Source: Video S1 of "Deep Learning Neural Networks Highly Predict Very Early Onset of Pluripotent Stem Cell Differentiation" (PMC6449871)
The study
The authors train neural networks on plain transmitted-light images to test whether undifferentiated pluripotent stem cells can be told apart from cells that have just been induced to differentiate.

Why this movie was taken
It accompanies a test of images taken during the first hour after induction. The cells are 46C mouse embryonic stem cells, unlabelled, in transmitted light (phase contrast, greyscale); no fluorescent marker is used. One condition is 2i+LIF medium (LIF plus MEK/ERK and GSK3 pathway inhibitors), which keeps cells undifferentiated. The other is EpiLCs medium (N2B27 with KSR, basic FGF and Activin), which induces epiblast-like cells. The last frame shows two labelled panels: 2i+LIF medium left, EpiLCs medium right. The first frame shows one large field, apparently the 2i+LIF field, so the layout changes and the clock may restart. The printed clock reads 01:40 min in the first frame and 57:00 min in the last. Frame interval and scale are not given; many frames are repeats. Blockiness in the first frame looks like video compression.

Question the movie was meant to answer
Does the appearance of the cells and colonies differ between the two media during the first hour, and if so, how and when?

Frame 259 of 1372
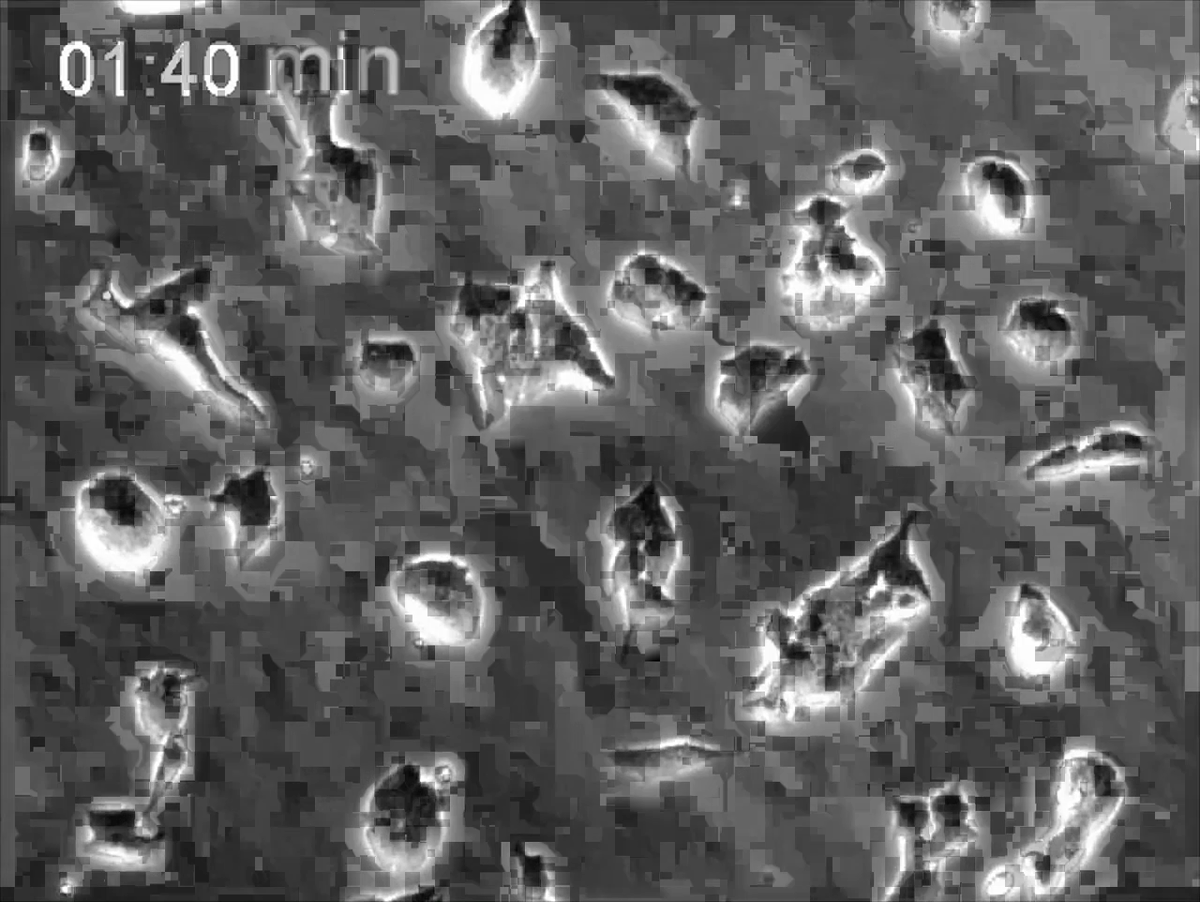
Mouse embryonic stem cells hold naive pluripotency here through a balance of signals: LIF acts through STAT3, while the inhibitors block MEK/ERK, which drives exit from the naive state, and GSK3, which restrains β-catenin. EpiLCs medium is expected to tip that balance, since it lacks this support and supplies FGF, which activates ERK, and Activin, which activates SMAD2/3. In other work ERK activity in these cells pulses about every seven minutes (PMC8918804), so it can change quickly, but the epiblast-like identity takes a day or more. The experiment therefore probes whether adhesion, the cytoskeleton and cell shape change before identity does.

The title names this field as 2i+LIF, with no medium change mentioned. The cells are sparse, single or in small clusters, and mixed in shape. Some are rounded, with the strong phase halo of a thick cell that is barely spread. Others are angular or spindle-like. At 00:30, before compression sets in, fine spikes and a thin tail below the central cluster show that several grip the substrate. In a few clusters cells adhere closely, but compact domed colonies, typical of established 2i cultures, are few. This mixture probably reflects recent plating, with cells at different stages of attachment, so spreading alone cannot be taken as differentiation. By 01:40 compression hides nuclei and fine membrane edges, leaving outline and thickness as the usable evidence.

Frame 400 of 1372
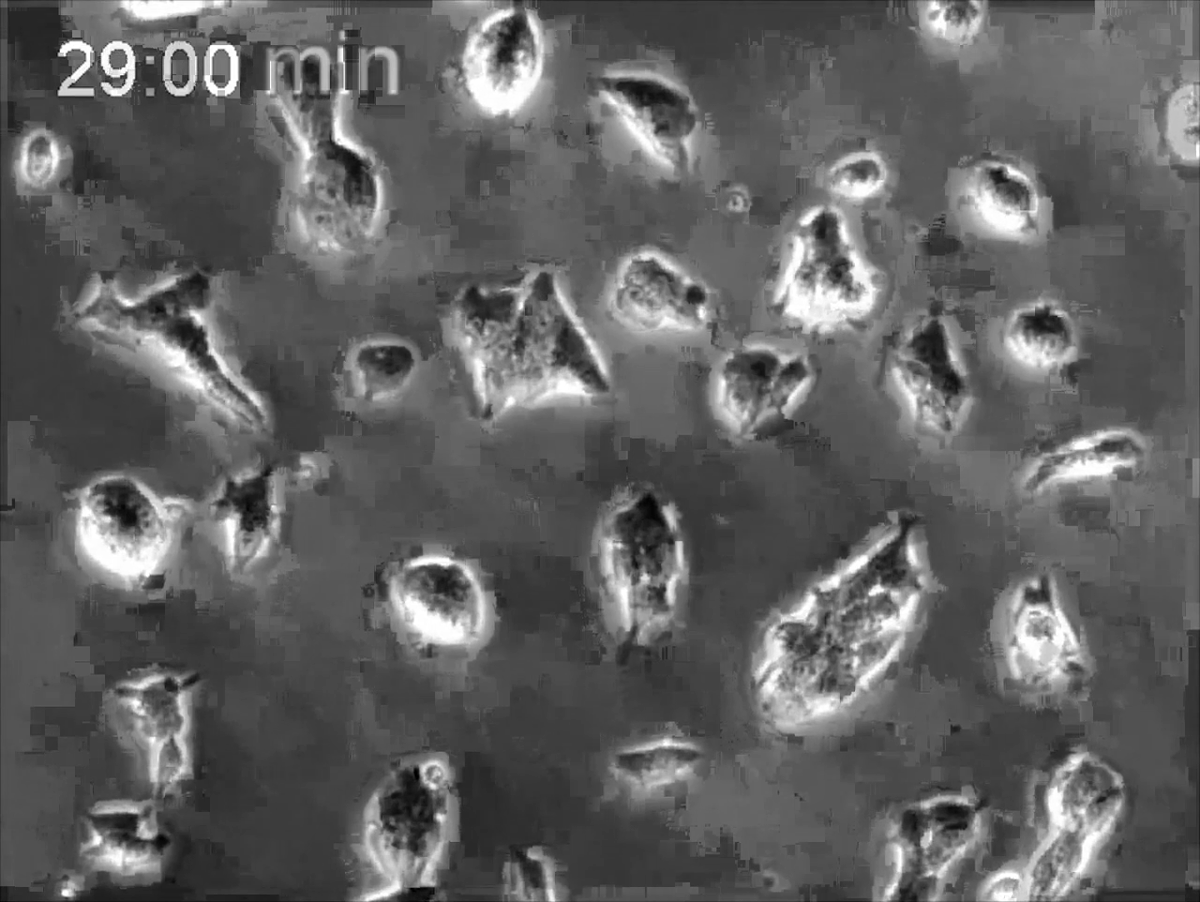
The cells, still in 2i+LIF, remodel their edges locally while the population stays put: over 27 minutes nearly every cell and cluster keeps its position and basic shape, with no clear division or death. The large elongated cluster draws in its ragged lower end and becomes smoother and rounder, and the lobed cluster near the top right becomes a more continuous wedge. Cortical actomyosin tension together with E-cadherin adhesion would probably produce this smoothing. The isolated spindle cell below centre shortens, probably as an anchored tip releases, whereas the pear-shaped cell right of the large cluster becomes angular and flatter, as expected of local protrusion and adhesion.

These opposite changes argue against a coordinated shift in shape, and set the background variation that an EpiLC response must exceed. Most rounded cells remain rounded, which weakens my recent-plating explanation; weak substrate adhesion in 2i could also account for them. The clearer internal texture reflects easing compression.

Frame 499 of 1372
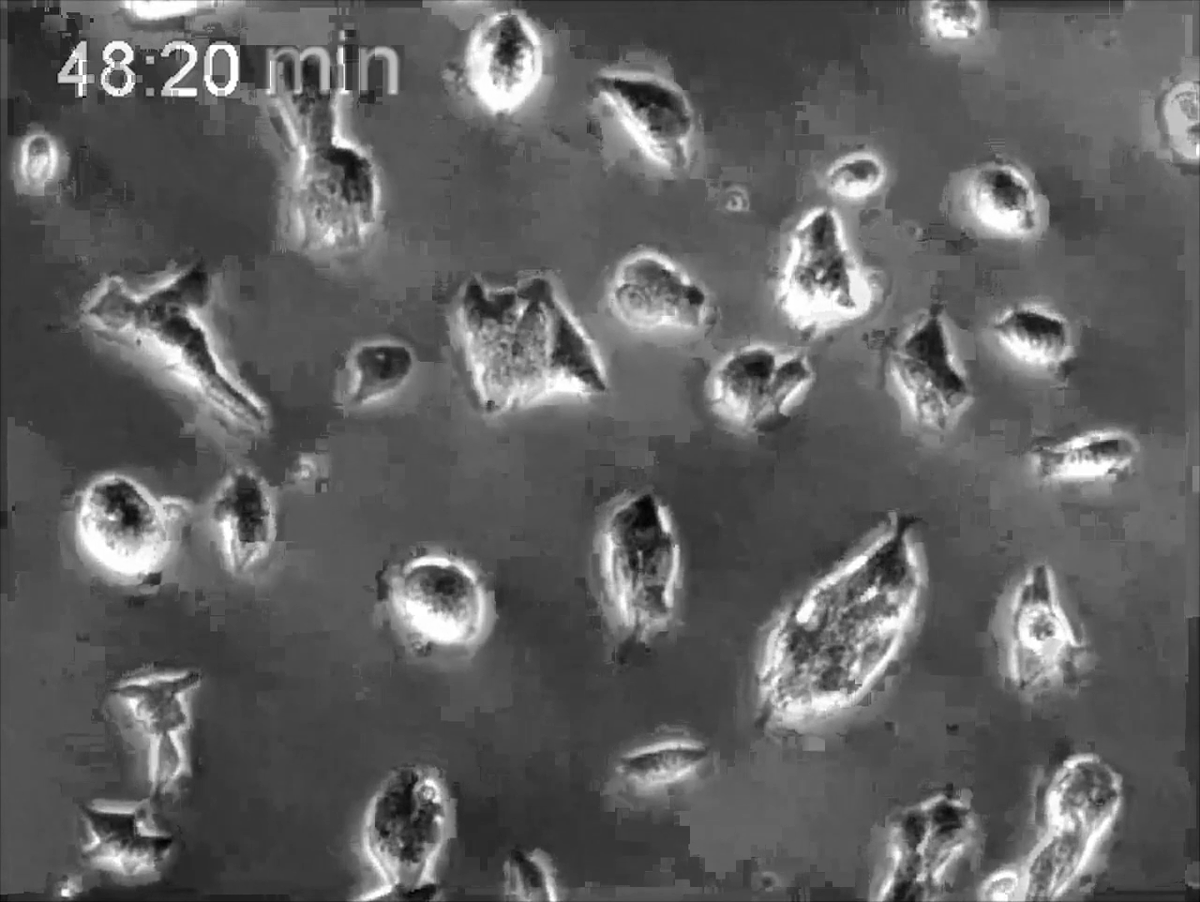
The 2i+LIF cells continue to adjust tension and attachment locally, without migrating or spreading as a population. The large elongated cluster straightens its flanks into a lens and, late in the interval, tapers at its lower end. Rounding is therefore not its steady course. Cortical actomyosin tension pulling between a few adhesion sites would probably give this shape.

In the four-cornered cluster, one upper peak draws in and an internal boundary becomes clearer, perhaps as neighbouring cells change thickness at their contact. The small spiky cell beside the large round one at left draws in its side points but keeps pointed ends, becoming a smooth spindle, as expected if lateral protrusions retract. In contrast, a round cell near the right edge gradually elongates, so rounded cells here are not all fixed in that state. The wedge-shaped cluster near the top right sends a point down from its base, which by about 48 minutes meets the small pair below: a new contact, since the gap was clear at 00:30.

After nearly 50 minutes, shape still fluctuates in both directions, with no clear division or death. An EpiLC response would need to appear as a shared directional shift, which a few changed outlines would not establish.

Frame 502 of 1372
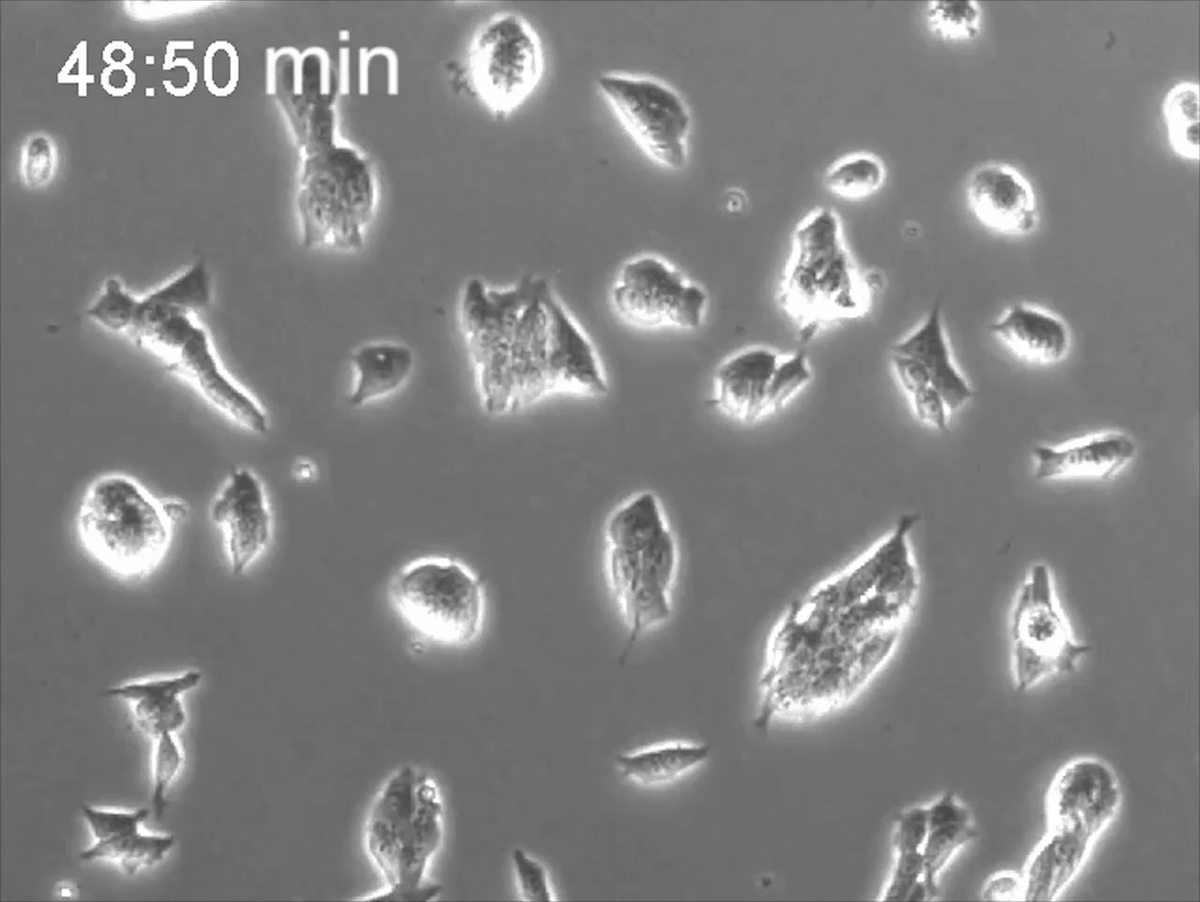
The cells hold their positions and overall shapes over these 30 seconds. Compression clears abruptly across the whole field, so the newly visible detail is no sudden response. It shows that many of these 2i+LIF cells are actively gripping the substrate: clusters and single cells carry sharp, thin processes, such as the tail below the central cluster and the spikes on the angular cell right of the large cluster. These are probably actin-rich protrusions or retraction fibres left at adhesion sites; one time point cannot separate them. A bridge now clearly links one cell of the small pair to the cluster above. It was absent at the start of the hour, so it is a recent contact rather than the remnant of an older one.

The small cell beside the large round one keeps a point at each end and a smooth flank between. Protrusions alone therefore cannot mark an EpiLC response; their number or extent would have to shift relative to this baseline.

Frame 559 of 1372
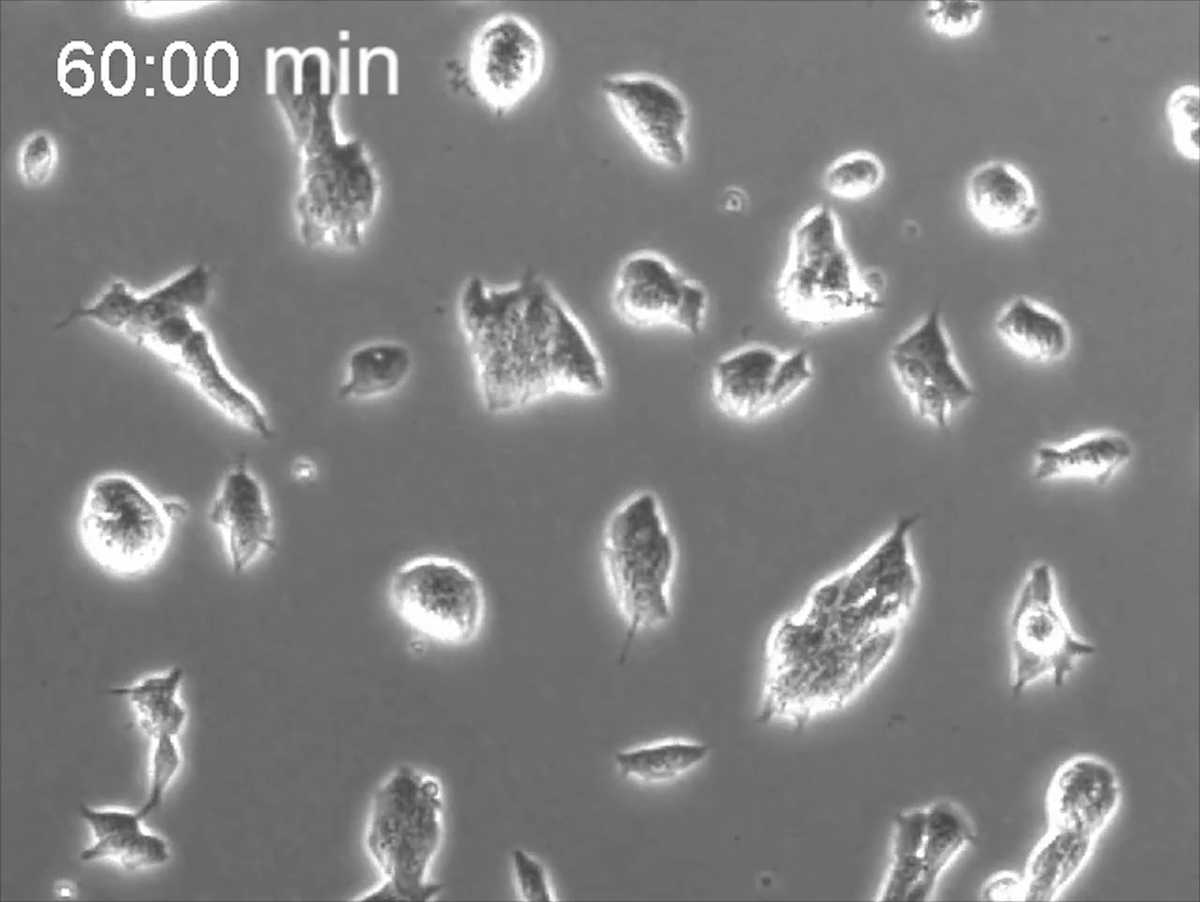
The cells complete the hour by letting go of some contacts while keeping others, so adhesion turns over locally. The bridge between the small pair and the cluster above lasts until about 52 minutes and is gone by 54:40, leaving the cluster with a blunt base. Actomyosin contraction outpulling a weak attachment would probably explain this. The last remnant is a wedge against the cluster's base, which agrees with the cluster having sent out the point.

The large elongated cluster also withdraws its tapered lower end into a blunter margin with short spikes. In contrast, the fine tail of the central cluster holds its place for these 11 minutes and stood at the same spot at 00:30, which favours an anchored retraction fibre over a probing filopodium. Boundaries fade inside the four-cornered cluster, as if cells there level in height or tighten their contacts.

Elsewhere cells gain and lose points, without net migration or clear division. In this 2i+LIF field, the hour brings no shared shift in shape.

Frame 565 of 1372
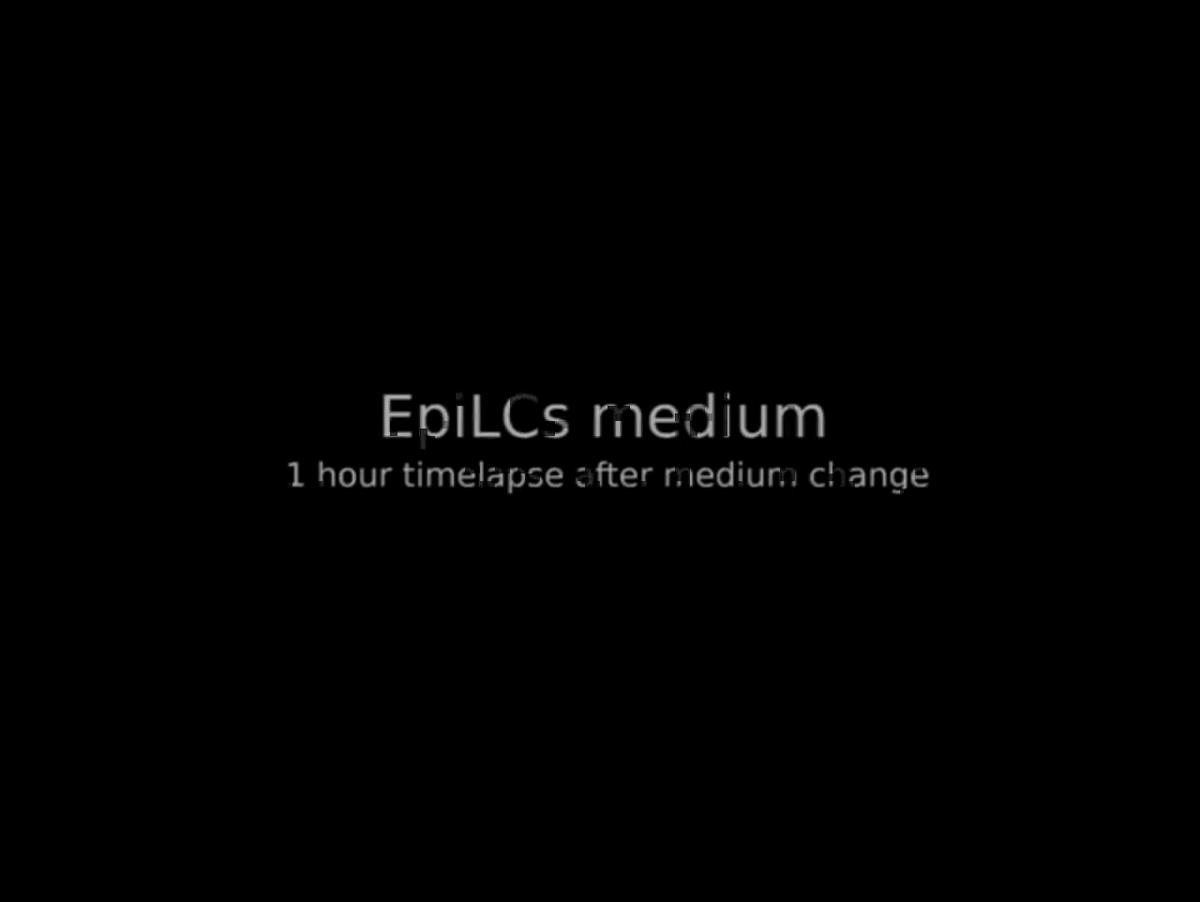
No cells are visible in this interval, so it adds no evidence about their behaviour. The movie moves on to the second condition, cells followed for one hour after a change into EpiLCs medium; the 2i+LIF title mentioned no such change. The new title also sets the clock: time should now count from about the moment the cells lose LIF and both inhibitors and meet FGF and Activin.

On that timescale, released ERK signalling could act directly on the actin cytoskeleton and adhesions within minutes. Released GSK3 is as good a candidate: in other work, withdrawing the GSK3 inhibitor but not the MEK inhibitor lowered ERM phosphorylation and membrane tension in these cells, which eases spreading (PMC7875115). Changes needing new transcription and protein would probably appear late in the hour, if at all. A medium change also brings fluid shear, cooling and fresh serum replacement, so an immediate reaction would not by itself be differentiation. The informative result would be many cells spreading or protruding in the same direction of change, sustained beyond the local, two-way fluctuations seen in 2i+LIF.

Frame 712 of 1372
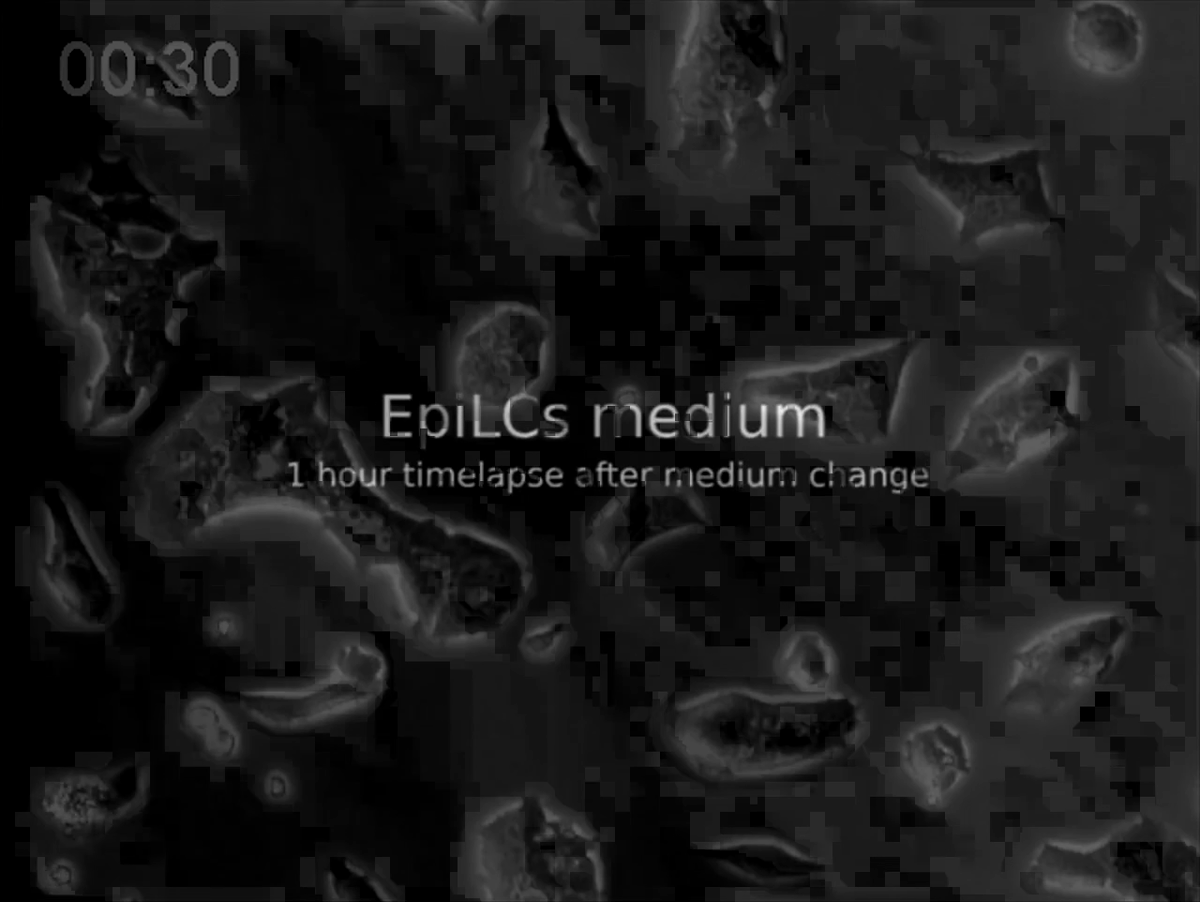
At 00:30 the cells shown in EpiLCs medium should still carry the shapes they had before the change. Remodelling of a whole population within 30 seconds of losing the inhibitors is unlikely, unless the change preceded clock zero by some time. This is a new set of cells, and many are already angular or elongated: the small cluster near the upper right has concave edges between pointed corners, as expected when cortical actomyosin pulls between a few adhesion sites, and a long, bent cluster spans the left half. Others remain rounded, including one in the upper right corner and small ones around the oval cluster below centre. Most margins are smooth and edged by a continuous bright halo, with no broad, dark lobes projecting from them, although the cluster at the top already seems to have a ragged lower end.

The mixture resembles the 2i+LIF field, perhaps with larger, more angular clusters, but that difference would be a starting condition, probably local density or plating. Each cell must therefore be compared with itself from here. The fade-in and compression hide the finest edges, so thin spikes cannot yet be judged.

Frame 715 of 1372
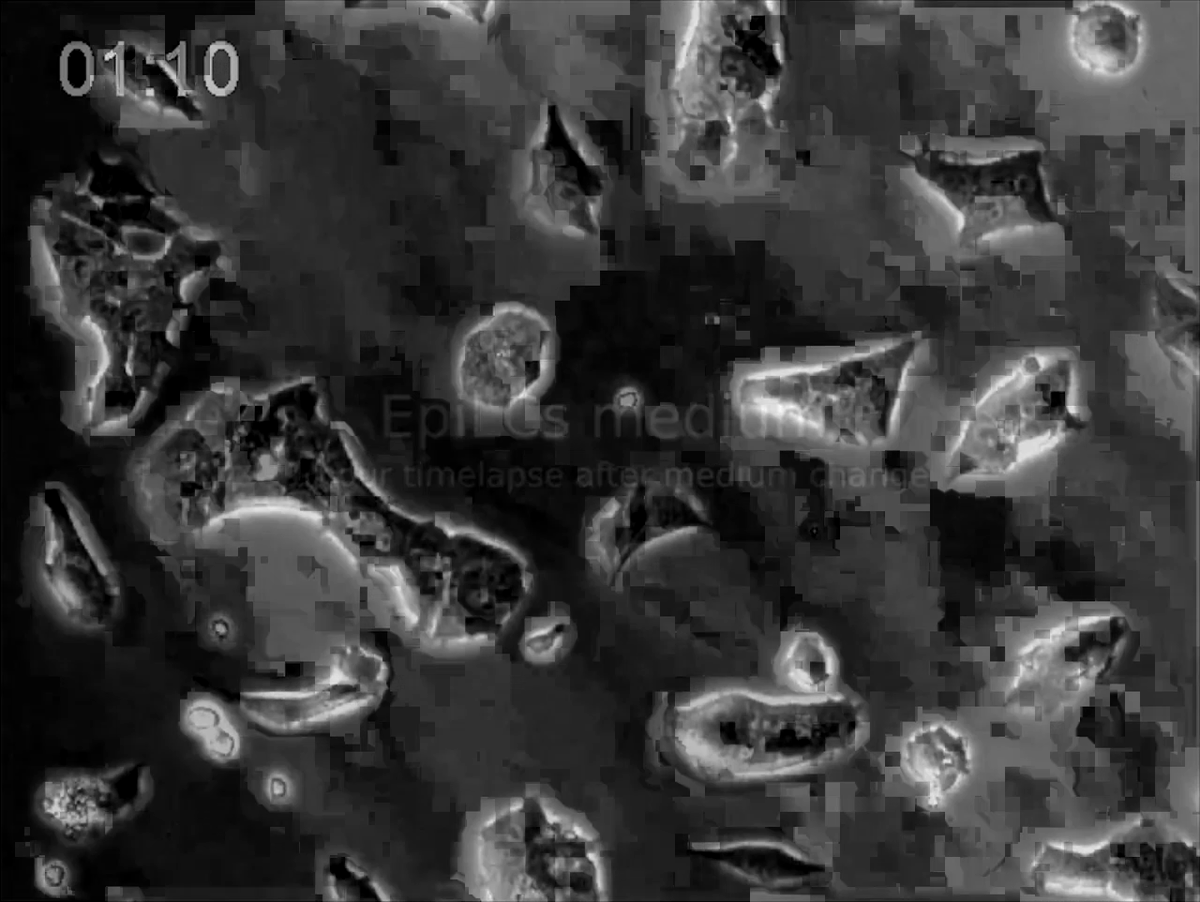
The cells show no measurable response over these 40 seconds: every cell and cluster keeps its position and outline, and the general brightening is only the movie's fade-in. Medium exchange therefore causes no visible rounding or detachment in this window, although any shock before recording began would be missed.

The clearer outlines do show that many cells already bear tension at the start. The long bent cluster and the smaller group near the centre have smooth, inward-curving free edges, and the four-cornered cluster at upper right is drawn in between its points. Such arcs probably form where contractile actin cables span fixed adhesions. Because they are present so early, they are probably carried over from before the change, so angularity alone cannot be credited to the new medium. The round cells, including the one against the oval cluster, have the most room to reveal new spreading. Compression still obscures internal texture and fine protrusions.

